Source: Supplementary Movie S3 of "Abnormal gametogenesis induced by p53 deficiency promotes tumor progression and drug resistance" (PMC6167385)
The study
The authors compare mice, primary bone marrow cells and human cancer cell lines with and without p53, and ask whether p53 affects the appearance and behaviour of cells resembling germ cells or early embryos.

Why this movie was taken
It follows a large cell in a culture of HCT116 human colon cancer cells lacking p53 (p53-/-). The authors call cells above about 25 µm in diameter "large". It is a single-panel, unlabelled, greyscale transmitted-light time lapse (looks like phase contrast) with no fluorescent marker. The supplement gives semisolid medium (methyl cellulose with 10% serum) for S3, but many cells here lie spread on the dish, which would fit regular medium, used in another of the paper's movies. The text and supplement also describe the movies differently, so the medium, and possibly the match, is unsure. The large round cell near the centre of the first frame is presumably the one followed. No drug treatment is stated. Frame interval, duration and scale are not given; 149 frames.

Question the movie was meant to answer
What does a large cell in a p53-/- culture do over time, and what becomes of it?

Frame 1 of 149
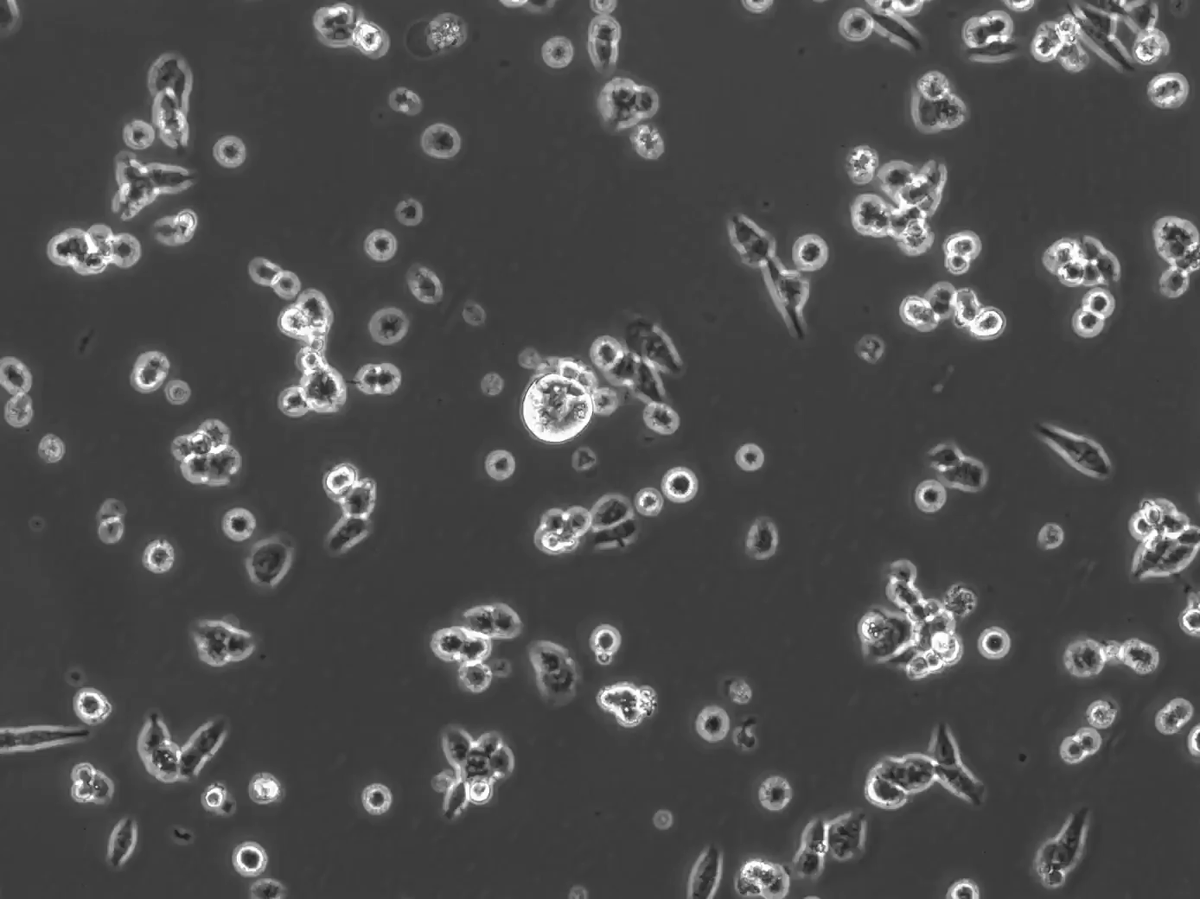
These are HCT116 colon cancer cells, an epithelial line that normally attaches, spreads and divides into tight islands. Their p53 is deleted. In other work, p53 arrests or kills many cells that fail to divide and double their genome; without it, such cells more often keep cycling and become large and polyploid. The movie asks what a large cell in this culture becomes: whether it divides, buds off small cells, spreads or dies.

The culture is sparse and seems only partly attached. Many cells are still round and refractile, singly or in pairs, while others have flattened into spindles or joined small clusters, so at least some have a surface they can grip. A few shrunken, granular cells are probably dying.

The presumed subject is a sphere about twice as wide as its round neighbours, which would mean roughly eight times the volume if both are spherical. It is strongly refractile, so it is thick and barely spread, and its contents are coarse and uneven. Several small cells press against one side. They could be its progeny, neighbours that stuck to it, or cells being engulfed; one frame cannot separate these. Nor can it show ploidy, or whether the cell is in mitosis, vacuolated or swelling before death.

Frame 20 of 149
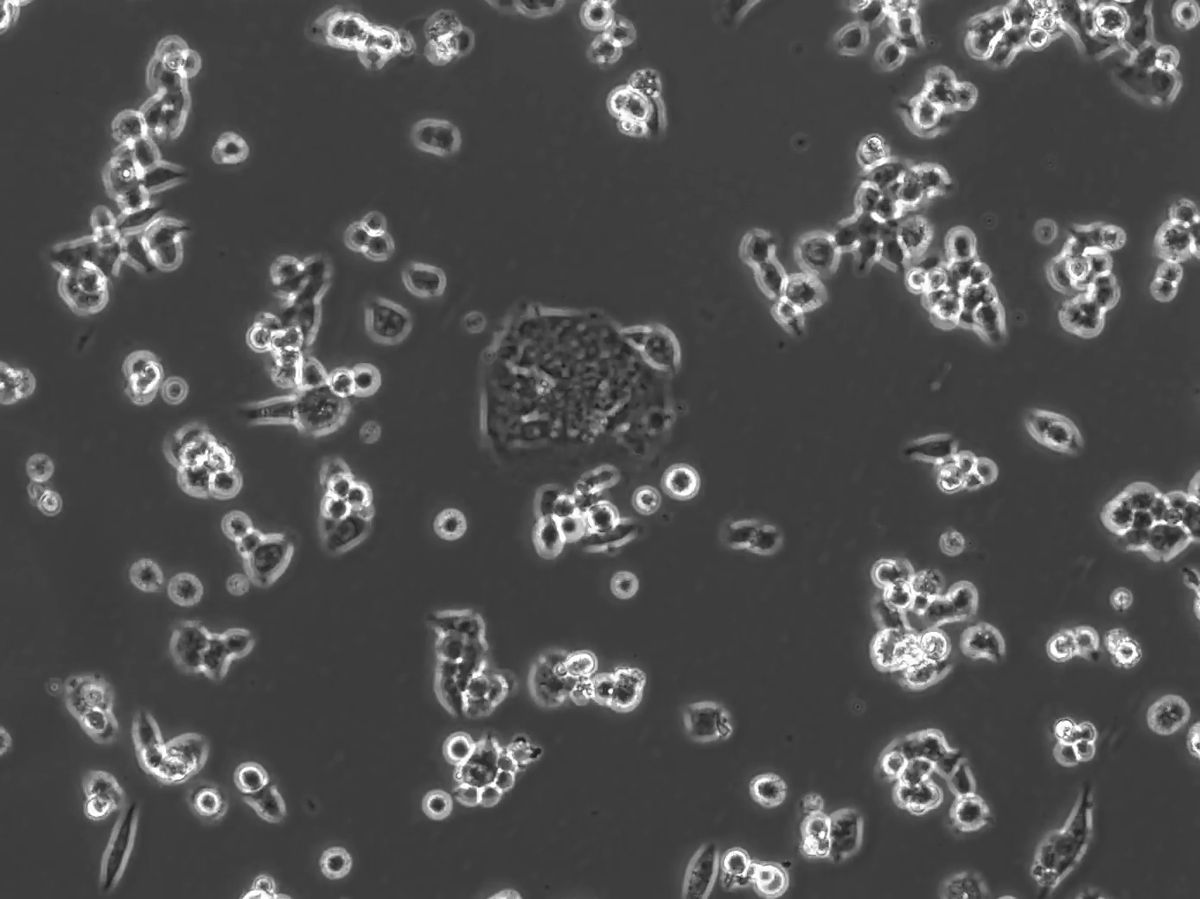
The large cell is alive and adhesive, and it respreads through violent blebbing. By frame 2 its smooth sphere has erupted into coarse blebs and lobes; by 5 one continuous rim encloses coarse contents, and from 6 it pushes out a thin lamella, darkens as it thins and slows as a broad polygon with straight, probably tensed, edges. Sphere, blebbing, then respreading without separation would fit exit from a failed mitosis, with cortical contraction tearing membrane off the cortex before adhesion returns. A cell settling after being plated could look similar; death is unlikely. Its footprint grows about sixfold. Flattening alone could supply that, since the sphere's volume would make a sheet only a few micrometres thick. Actin-driven protrusion and new integrin adhesions probably power it, with membrane drawn from folds and vesicles.

The sheet shows no internal cell borders, so it looks like one cell or a syncytium. Its many grains are much smaller than neighbouring cells and could be vesicles, vacuoles or nuclear fragments; none can be called nuclei here. Most small cells once pressed against it are no longer distinct. They may have moved, been overrun, fused or been engulfed; at least one remains at its edge. I see no budding or division of the giant. Elsewhere, small cells gather into tighter clusters.

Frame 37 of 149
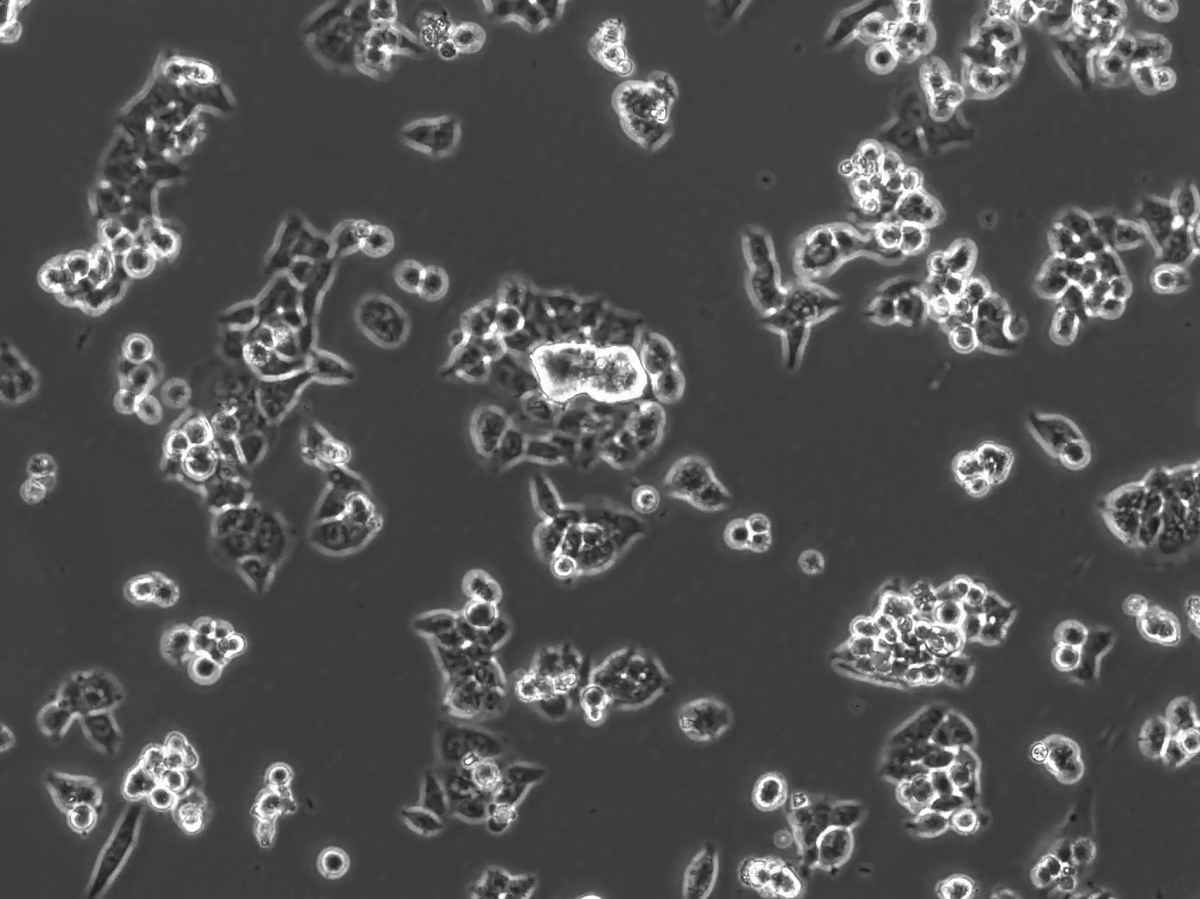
The giant cell abruptly withdraws its sheet and appears to enter mitosis. It stays broad and flat, enlarging slightly, through frame 32, pulls in at 33, is a refractile sphere by 34–36, and by 37 is elongated with a notch near its middle. That order fits mitotic rounding, probably by cortical tension and adhesion loss, then anaphase elongation and the start of furrowing. Chromosomes are not visible and separation is incomplete, so an abortive division or another contraction remains possible.

As it retracts, roughly twenty small cells with distinct borders appear across its former footprint. The borderless sheet I read as one cell or syncytium was therefore probably a giant spread over small cells, perhaps those once pressed against it and their offspring. Partitioning of the giant into small cells is the alternative, but its sphere is, if anything, slightly wider than at the start (by about a tenth), so that would require substantial growth first.

Elsewhere, cells flatten and join into larger epithelial islands, so the culture is healthy enough to spread and probably proliferate.

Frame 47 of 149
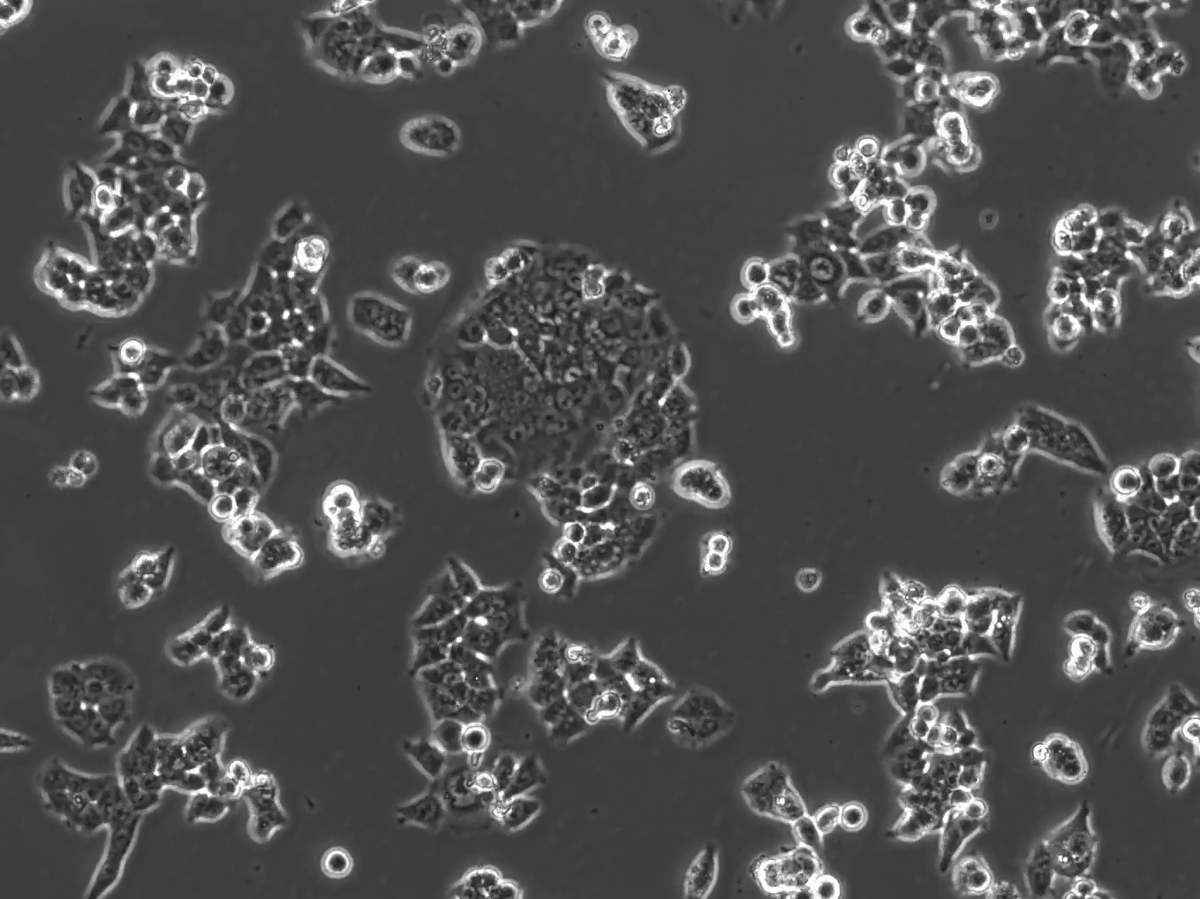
The giant cell appears to divide unequally, but the separation does not last visibly. By frame 38 the notched body has become a larger upper mass with two or three smooth lobes and a smaller, coarsely granular lower mass, joined by a thin beaded strand. By 39–40 the upper mass has lost its refractility and flattened, while the lower one has become a patch of small round profiles. A bright border runs between the two through 42–43, so late cytokinesis is now well supported. From 44 that border fades as the upper part spreads over most of the island, with little expansion after that. The furrow may have regressed into one polyploid or multinucleate cell, or two unequal daughters may lie with a hidden boundary; the lower mass could also be a blebbing fragment mixed with small neighbours. A non-mitotic contraction is less likely.

The small cells blur as the sheet advances but stay distinct at the rim, which supports overlap rather than partitioning. By 47, many ring-like profiles with a central dot resemble nuclei with nucleoli. They could belong to the giant or to cells beneath it, and a finely granular patch largely lacks them. The small-cell cluster below has joined the island, and other islands keep merging.

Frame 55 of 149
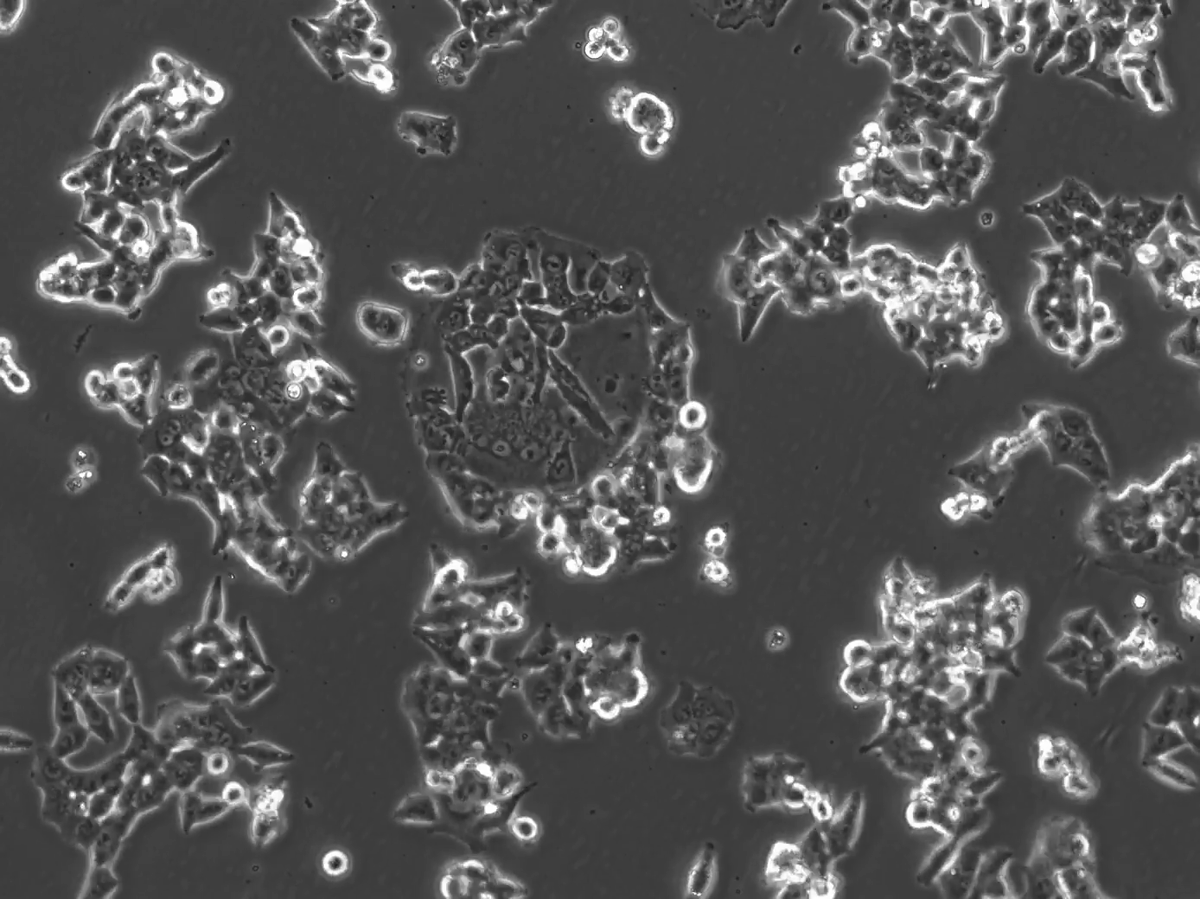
Small cells become distinct within the giant's territory without the giant rounding up or withdrawing. Most of their borders appear in one step at frame 48, when the whole field comes into different focus, so this is mainly cells becoming visible rather than cytoplasm being cut up. With those borders clear, many small cells with their own nuclei are seen lying over or under the sheet, which supports overlap and gives no sign of partitioning; I see no furrows cutting the sheet.

Real behaviour follows. A small cell within the territory is a pair of equal touching spheres at 52, shows a bright line between them at 53, and its halves loosen by 54. That looks like an ordinary division, so small cells here can multiply by themselves. By 54–55 others pull apart around a smooth, nearly empty area crossed by a spindle-shaped cell, while the overall outline barely changes, so they are probably contracting and migrating on their own.

A granular patch still holds several nucleus-like rings without visible borders, so a multinucleate giant probably persists. The smooth area may be its very thin lamella or bare dish. The other islands keep filling in and joining.

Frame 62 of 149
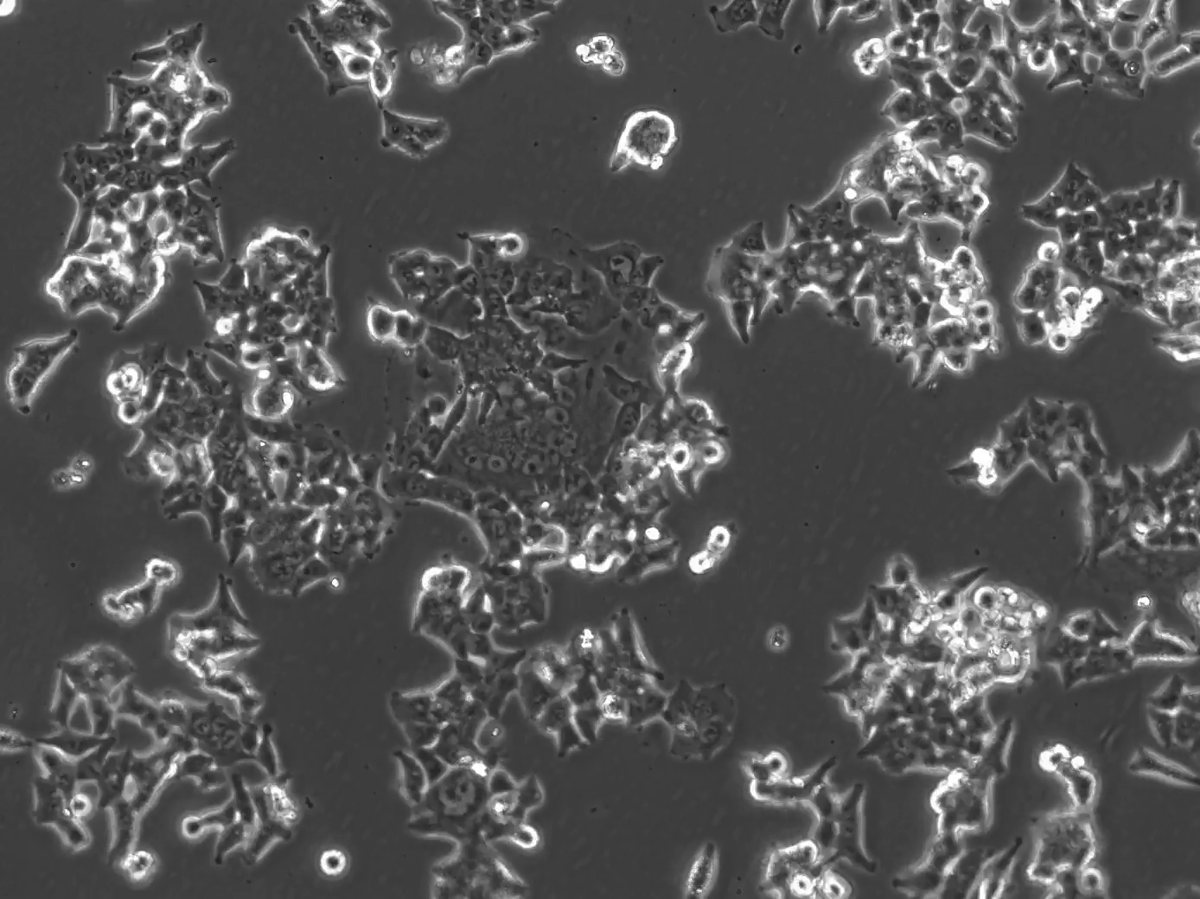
The giant most likely persists as one flat, multinucleate cell with small cells moving around and over or under it. Its granular patch now holds roughly ten to fifteen ring-like profiles with central dots, probably nuclei with nucleoli, and no borders separate them. The patch grades into the smooth area, which is therefore more likely the giant's thin cytoplasm than the bare dish I allowed at frame 55. The spindle-shaped cell and its neighbours have moved, while those above have flattened together, by 61–62, into a crowded granular patch with a ragged, bright lower edge. This favours migration and overlap over partitioning, although fusion or closely packed cells could look similar.

On the giant's left flank, small cells leave a nearly empty strip bounded by a faint dotted line, either a very thin lamella or a retraction trail.

Beside that flank, a flat body with one outline becomes heart-shaped by 57–59 and a rounded pair by 60. No single mitotic sphere precedes the pair, so two closely attached cells drawing in is at least as likely as division. In the neighbouring island, a large cell rounds at 56 and is no longer a distinct sphere by 60; its outcome is unclear. That island now touches the giant's territory.

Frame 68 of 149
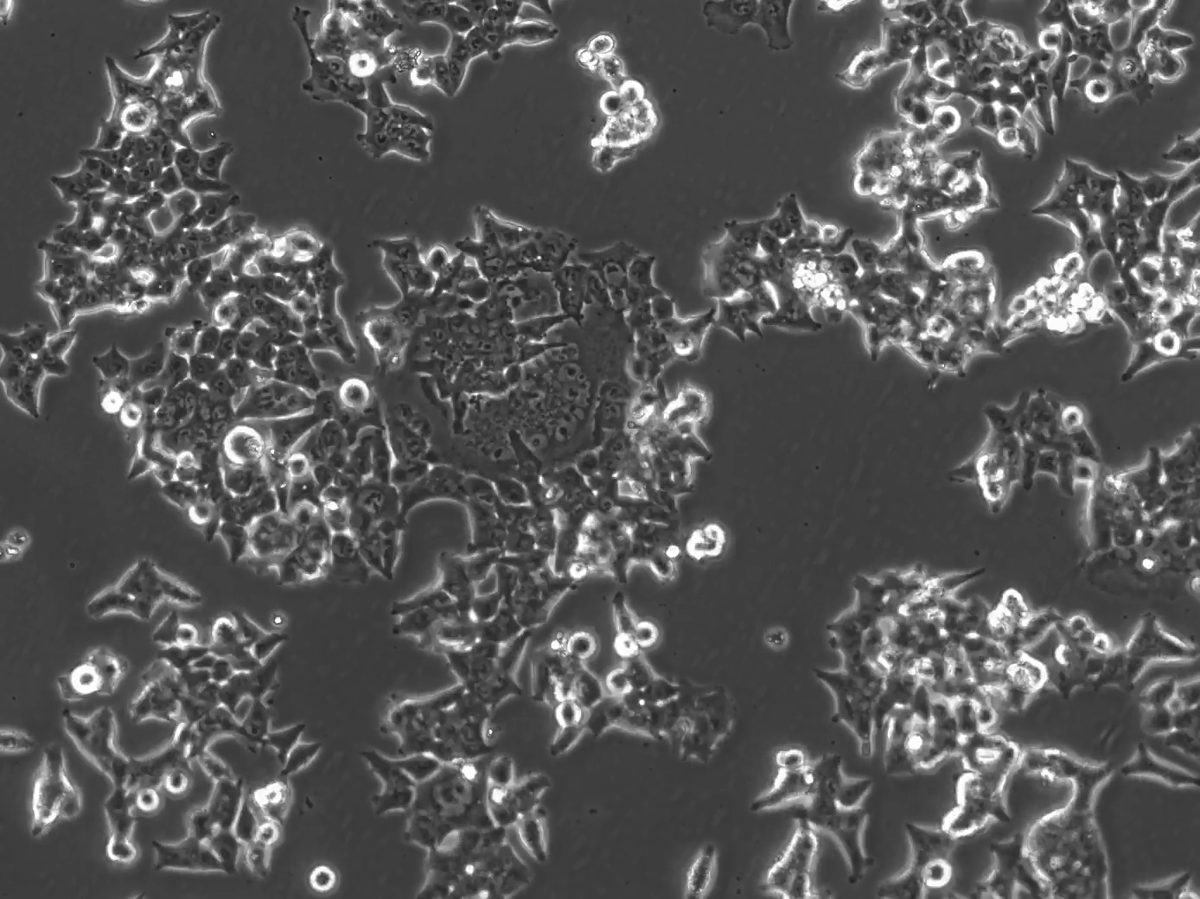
The giant stays flat and neither rounds up nor splits over this interval, which strengthens its identity as one living multinucleate cell. Its many nucleus-like rings still lie together without borders, surrounded by a smoother margin that is probably organelle-poor cytoplasm. The crowded granular patch on its upper left, however, is a separate territory: the ragged line between them becomes a short bright ridge by 65 and a nearly continuous bright border at 66–68. The second patch is packed with smaller nucleus-like profiles and shows few internal borders, so it could be a tight group of small cells pressing on the giant or a second multinucleate cell. Small spindle-shaped cells still move along this boundary. On the giant's left, the neighbouring island grows inward and largely fills the empty strip.

In the island to the right, another large cell is a refractile sphere at frames 64–65, turns coarsely granular by 66, and is a cluster of bright blebs by 68. It probably entered mitosis and died, although rounding can also begin apoptosis. A large cell in the left island is now rounded, outcome unknown.

Of the flank pair, one cell is a tight sphere at 63–65 and blebs at 66 while its partner lies flat beside it, so they were separate cells by then.

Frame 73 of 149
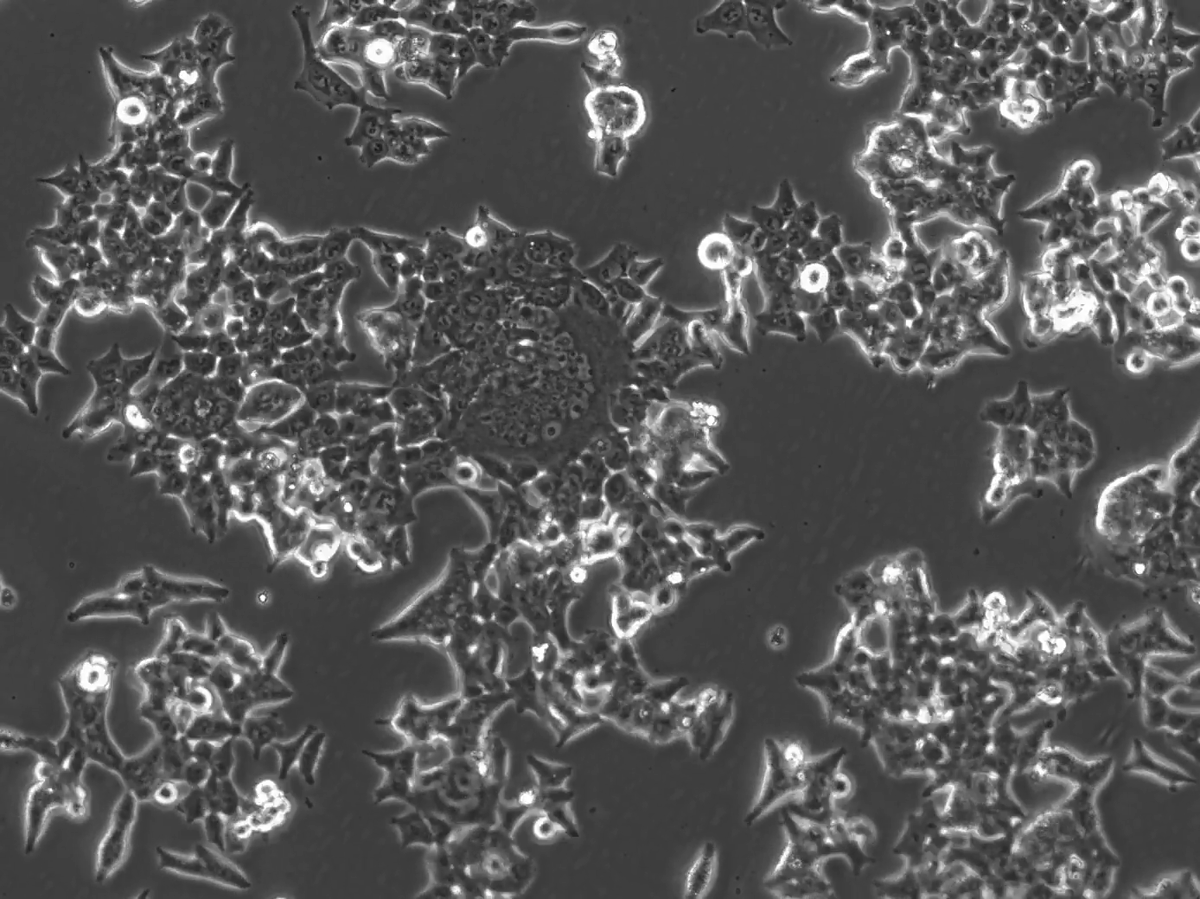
The giant stays flat and undivided, and the boundary between it and the granular patch on its upper left begins to disappear. At frames 69–71 a curved bright border still separates the giant's nuclear patch from that second territory, which is packed with small nucleus-like profiles; by 72 the border is shorter and by 73 only fragments remain. Such edges are bright where one cell's thick margin meets another, so the two have flattened to the same height, slid over one another, or fused. Fusion would add nuclei to the giant, but a lost border in this contrast does not prove shared cytoplasm, and the packed grains cannot all be called nuclei.

Other large cells keep changing shape. The rounded one in the left island becomes granular at 69 and is no longer a sphere by 70, its outcome unclear. At the right edge, a broad flat cell retracts into a thick, bright-rimmed dome and may be entering mitosis or simply contracting.

Another rounded cell beside the giant's left flank blebs at 70 and has flattened by 72 without obvious debris, consistent with mitotic exit. The blebbing cell in the right island instead draws together into one small, compact, very bright sphere by 73, which supports the death I favoured.

